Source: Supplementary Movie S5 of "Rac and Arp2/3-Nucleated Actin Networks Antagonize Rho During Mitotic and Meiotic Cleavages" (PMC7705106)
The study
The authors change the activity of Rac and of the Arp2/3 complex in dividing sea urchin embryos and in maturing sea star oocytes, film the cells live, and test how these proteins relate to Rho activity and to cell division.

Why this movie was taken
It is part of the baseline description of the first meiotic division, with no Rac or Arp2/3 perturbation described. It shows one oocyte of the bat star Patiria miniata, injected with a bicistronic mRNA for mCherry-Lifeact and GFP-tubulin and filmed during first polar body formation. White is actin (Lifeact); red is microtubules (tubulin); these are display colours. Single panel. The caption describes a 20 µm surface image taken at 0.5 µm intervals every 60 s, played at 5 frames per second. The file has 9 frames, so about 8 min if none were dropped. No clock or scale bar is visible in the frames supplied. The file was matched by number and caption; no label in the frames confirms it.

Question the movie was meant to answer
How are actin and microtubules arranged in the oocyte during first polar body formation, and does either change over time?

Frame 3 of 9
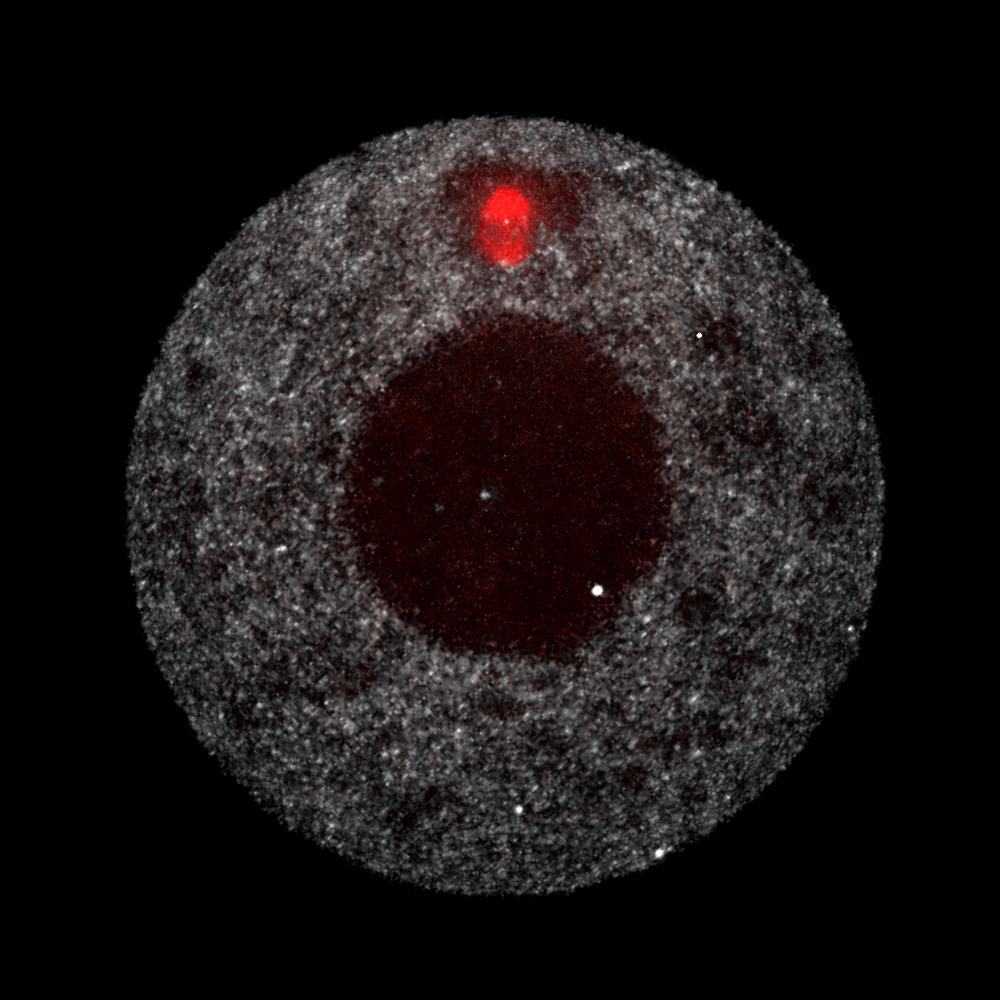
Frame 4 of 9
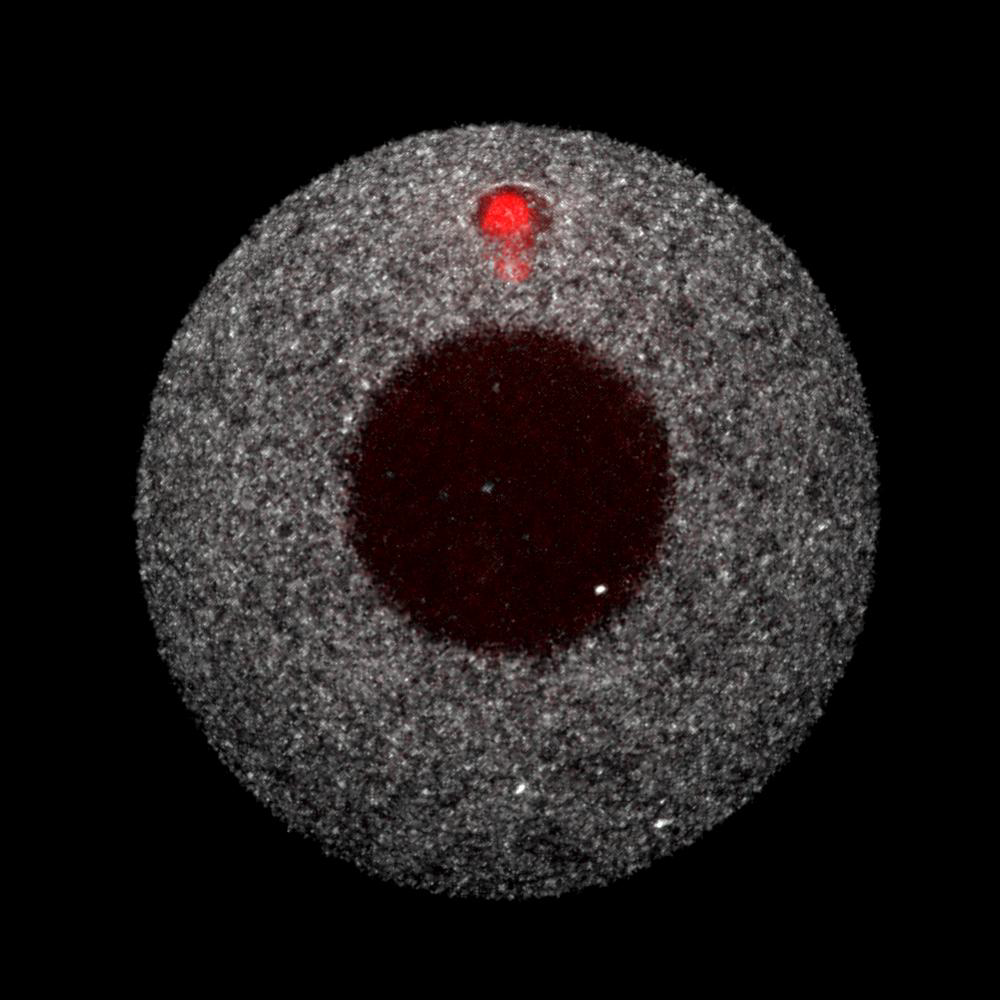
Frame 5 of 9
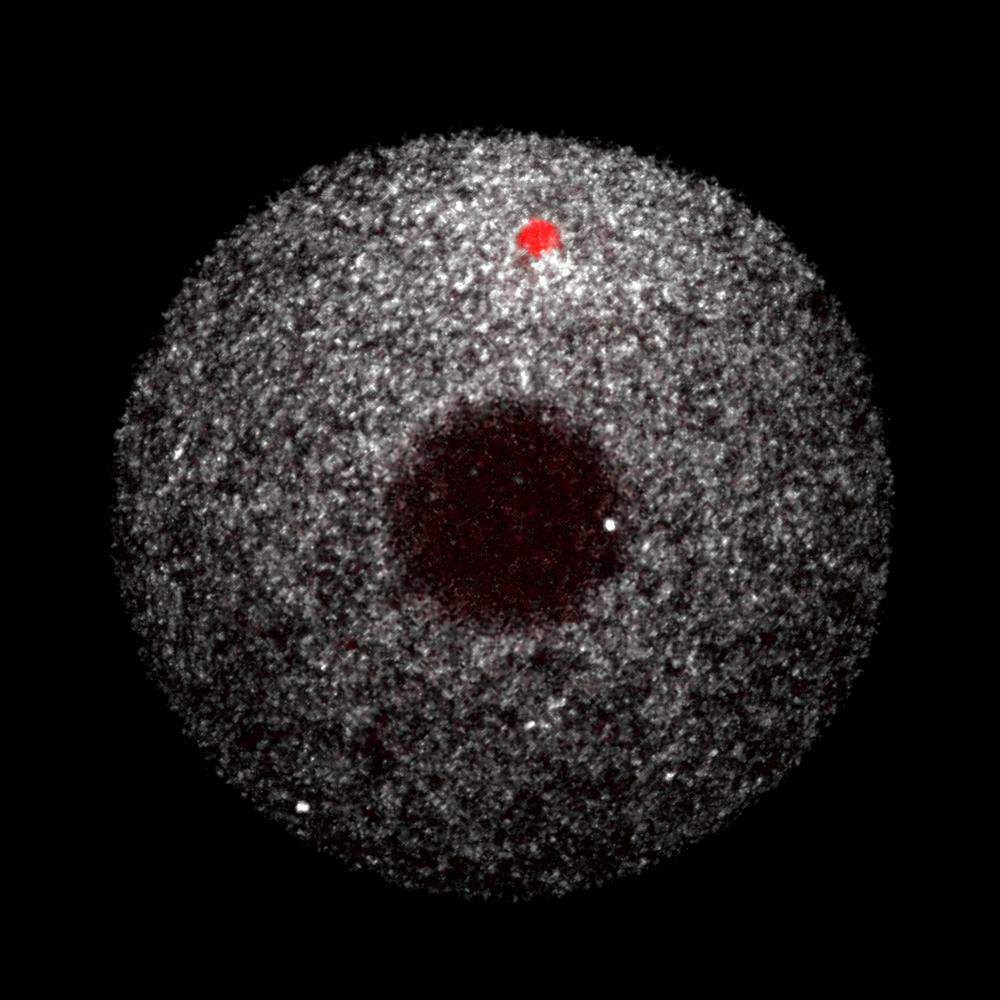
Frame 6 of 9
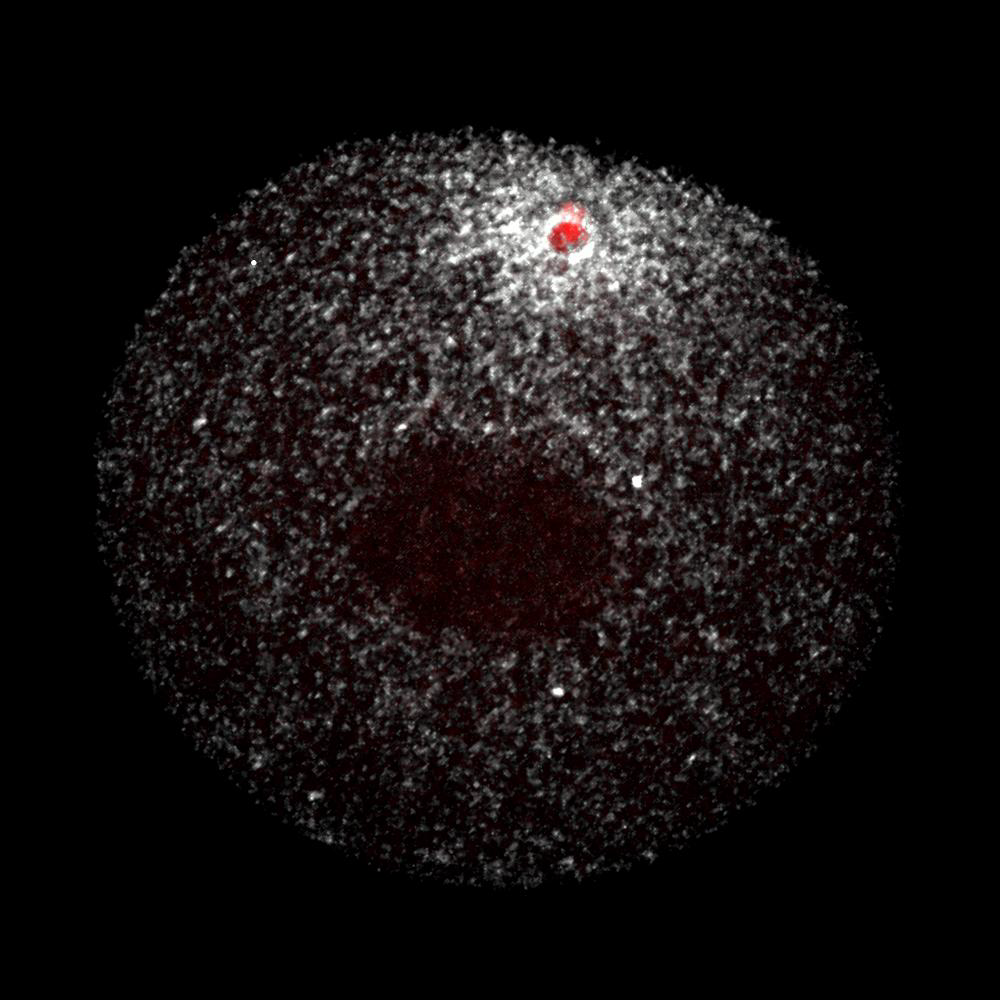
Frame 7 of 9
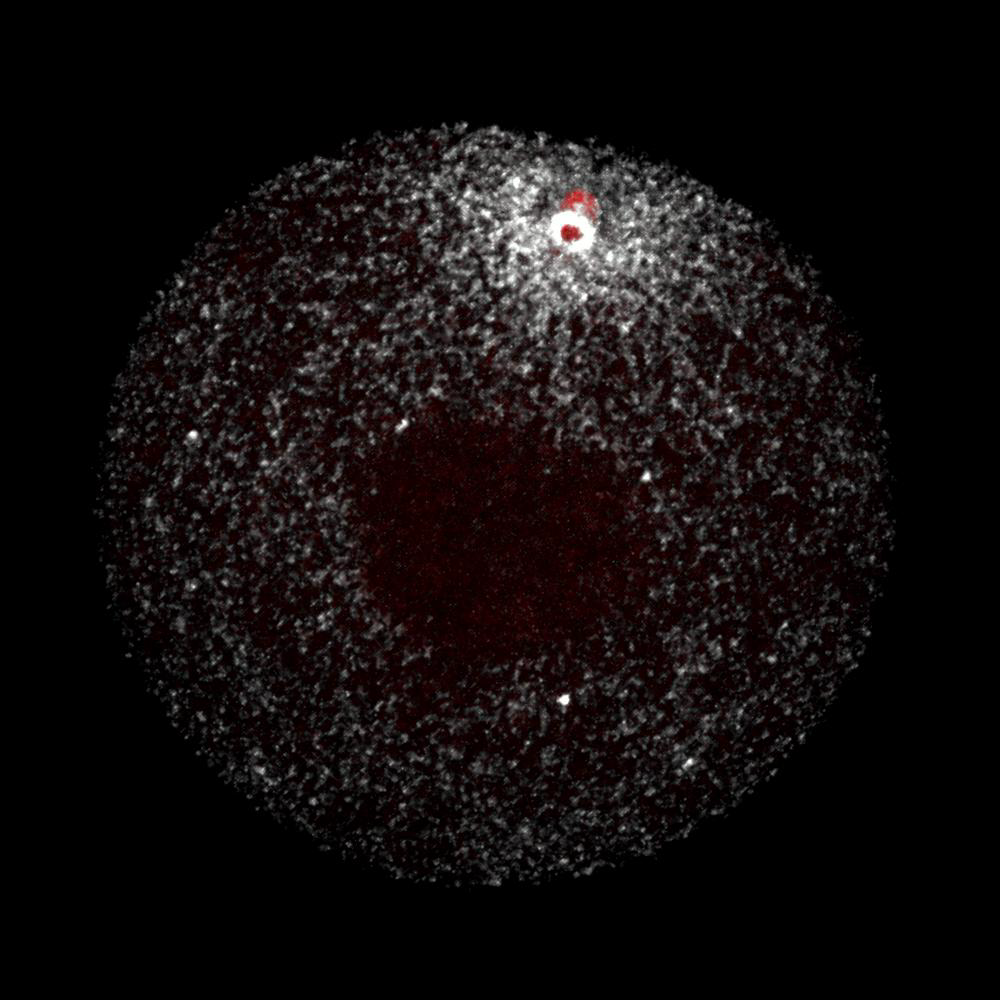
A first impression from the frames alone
Persistent puncta act as cortical fiducials: the surface converges along the animal–vegetal axis as actin peaks, then partly recovers. Seen in the frames: several bright puncta keep the same mutual arrangement through most of the movie and can be followed by eye. Between frames 3 and 6 the vegetal puncta move toward the animal pole by roughly a tenth or more of the oocyte diameter, while the vegetal outline hardly moves. The spindle site meanwhile sits slightly farther from the animal margin, so the two approach from opposite sides. By contact-sheet estimate, the distance from spindle to vegetal punctum falls by about a quarter by frame 6 and partly recovers by frame 9. Two neighbouring puncta also come closer by about 10% in frames 4–5 and separate again. Inference: if the puncta are attached to the cortex, this is local surface contraction and re-extension during the actin wave, which the notes inferred only from outline and gap size. A simple roll should move spindle and puncta the same way. Limits: the projection is curved, the tracked spindle landmark changes from tubulin lobe to actin ring, and the puncta could be debris on the egg envelope.

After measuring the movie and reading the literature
Egg surface slides toward the polar body site
In one sea star egg, three bright spots move together toward the polar body site as a contraction wave passes and then partly slip back; the actin mesh around one of them moves with it, so the egg's skin appears to slide and deform rather than the whole egg simply rolling.

Two decisive tests could not be run: distances along the true 3D surface, and surface tracking with Rho or ROCK blocked. What follows concerns motion seen in projection in two oocytes.

Before the first polar body forms, a belt of Rho-driven contraction crosses the sea star oocyte from the vegetal to the animal pole; the source paper describes this wave. Do bright spots show the surface itself sliding?

Three of three spots were followed through nine frames. Between frames 3 and 6 they move 96-118 px toward the animal pole, 12-15% of the diameter, while the vegetal outline shifts 10 px. Spindle-to-spot distance falls 22%, then partly recovers. Two of three spot pairs close by 8-10% and reopen; the third does not. The claim that the spindle moves the opposite way fails: its centre stays about 112 px from the animal edge.

Are the spots on the cortex? For V1, yes: with spots masked, the surrounding actin moves with it in 5 of 8 steps, including all three contraction steps. V2 agrees in 4 of 8, A in only 1 of 8. Scrambled texture gives 0 of 48. A harsher decoy-mask control lowers the total from 10 to 5 of 24, but keeps V1's two largest steps. Spot A's attachment is unproven.

Is it a roll? Some rotation or drift is present. Alone, it would put the spindle at y about 139; it is at 233. In frames 6-8 animal actin moves up while vegetal actin moves down.

The one other surface-view movie, Video_6 with active Rho, agrees: the surface moves animalward as Rho rises, fastest vegetally; later, tissue beyond the ring moves toward it at up to 12 px per frame while the rest is nearly still; then this reverses. Rigid motion does not fit those phases, though frames 4-7 are nearly rigid and vegetal return is weak. Videos 8 and 9 cannot test it.

Against a strong reading: changing shape may produce some or all of the pair shortening; two of three modelled surface distances do not recover; and the frame 1-2 vegetal shift fits a roll. Speed is uncertain because Fig. 4A times do not fit the captioned 60 s interval.

The paper reports the wave and plots Rho intensity, but in the figures viewed (4, 5, 6, S2) never surface displacement. Klughammer et al. predicted in-plane flow and asked for it to be imaged. This is an expected part of a known wave, seen directly in two oocytes, with the 1978 Hamaguchi and Hiramoto paper unread.

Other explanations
1. Rigid roll or drift alone (about 5%; a partial contribution is likely). For: puncta and spindle all shift right 33-61 px at f3-6; V1-V2 nearly constant; the f1-2 step fits a roll. Against: spindle prediction missed by about 95 px; opposite patch motions in both movies.
2. Projection effect of shape change without surface strain (about 10%). For: semi-axes change from 394 x 379 px (f4) to 382 x 404 (f6); gap equivalent radius from 155 to 89 px. It may explain part or all of the 8-10% pair shortening. Against: about 100 px movement versus 10-13 px outline change; Video_6 fields.
3. Debris on the egg envelope (V1 about 3%, V2 about 10%, A about 25%). Against for V1: surrounding actin moves with it. A lies over the dark gap in f3-4 with no cortical texture there, so its attachment is unproven.
4. Particles carried in cytoplasmic flow (about 5%; mainly A). Against for V1: actin texture co-moves. A was not distinguished.
5. Landmark change, tubulin to ring: real; it weakens the late spindle distances but does not produce the puncta motion.

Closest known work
Nearest: PMC6264906 (Klughammer 2018; passages opened). Same: starfish SCW, direction, deformation lasting minutes after the wave. It measured surface shape and internal flow, modelled tangential flow toward the contraction band, and said this must be confirmed 'by imaging actomyosin flow in the plane of the cortex'; its S12 legend calls such flow 'most likely'. What is left as new: seeing that in-plane motion, in 2 oocytes from another lab's movies.
PMC5636809 (Bischof 2017; passages opened): travelling RhoA/Rok/myosin II contraction band in starfish; measures curvature; no cortical markers in the passages read.
PMC3832532 (Satoh 2013; opened, my search words gave no match; abstract read): surface tension and actin in starfish polar body formation.
PMC10866705 (abstract only): cortical actomyosin flow in ascidian oocytes, a general precedent.
Hamaguchi & Hiramoto 1978: not accessible; may already contain surface-marker data.

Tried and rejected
First script printed nothing, the second stopped after frame 3; rewritten. Sphere geodesics at R 395, 410, 440 px depend on pair and R and contradict full recovery, so no strain is claimed. Grid PIV of Video_6 was sparse early; replaced by punctum-centred patches with forward-backward check. The first masked-texture test lacked a control and its z scores did not separate hits from misses; controls added: scrambled 0 of 48, decoy discs 5 of 24. No trackable surface puncta seen by eye in the medial movies. Seven searches returned no paper whose title or opening reports tracked cortical markers in the starfish wave; this does not cover closed papers.

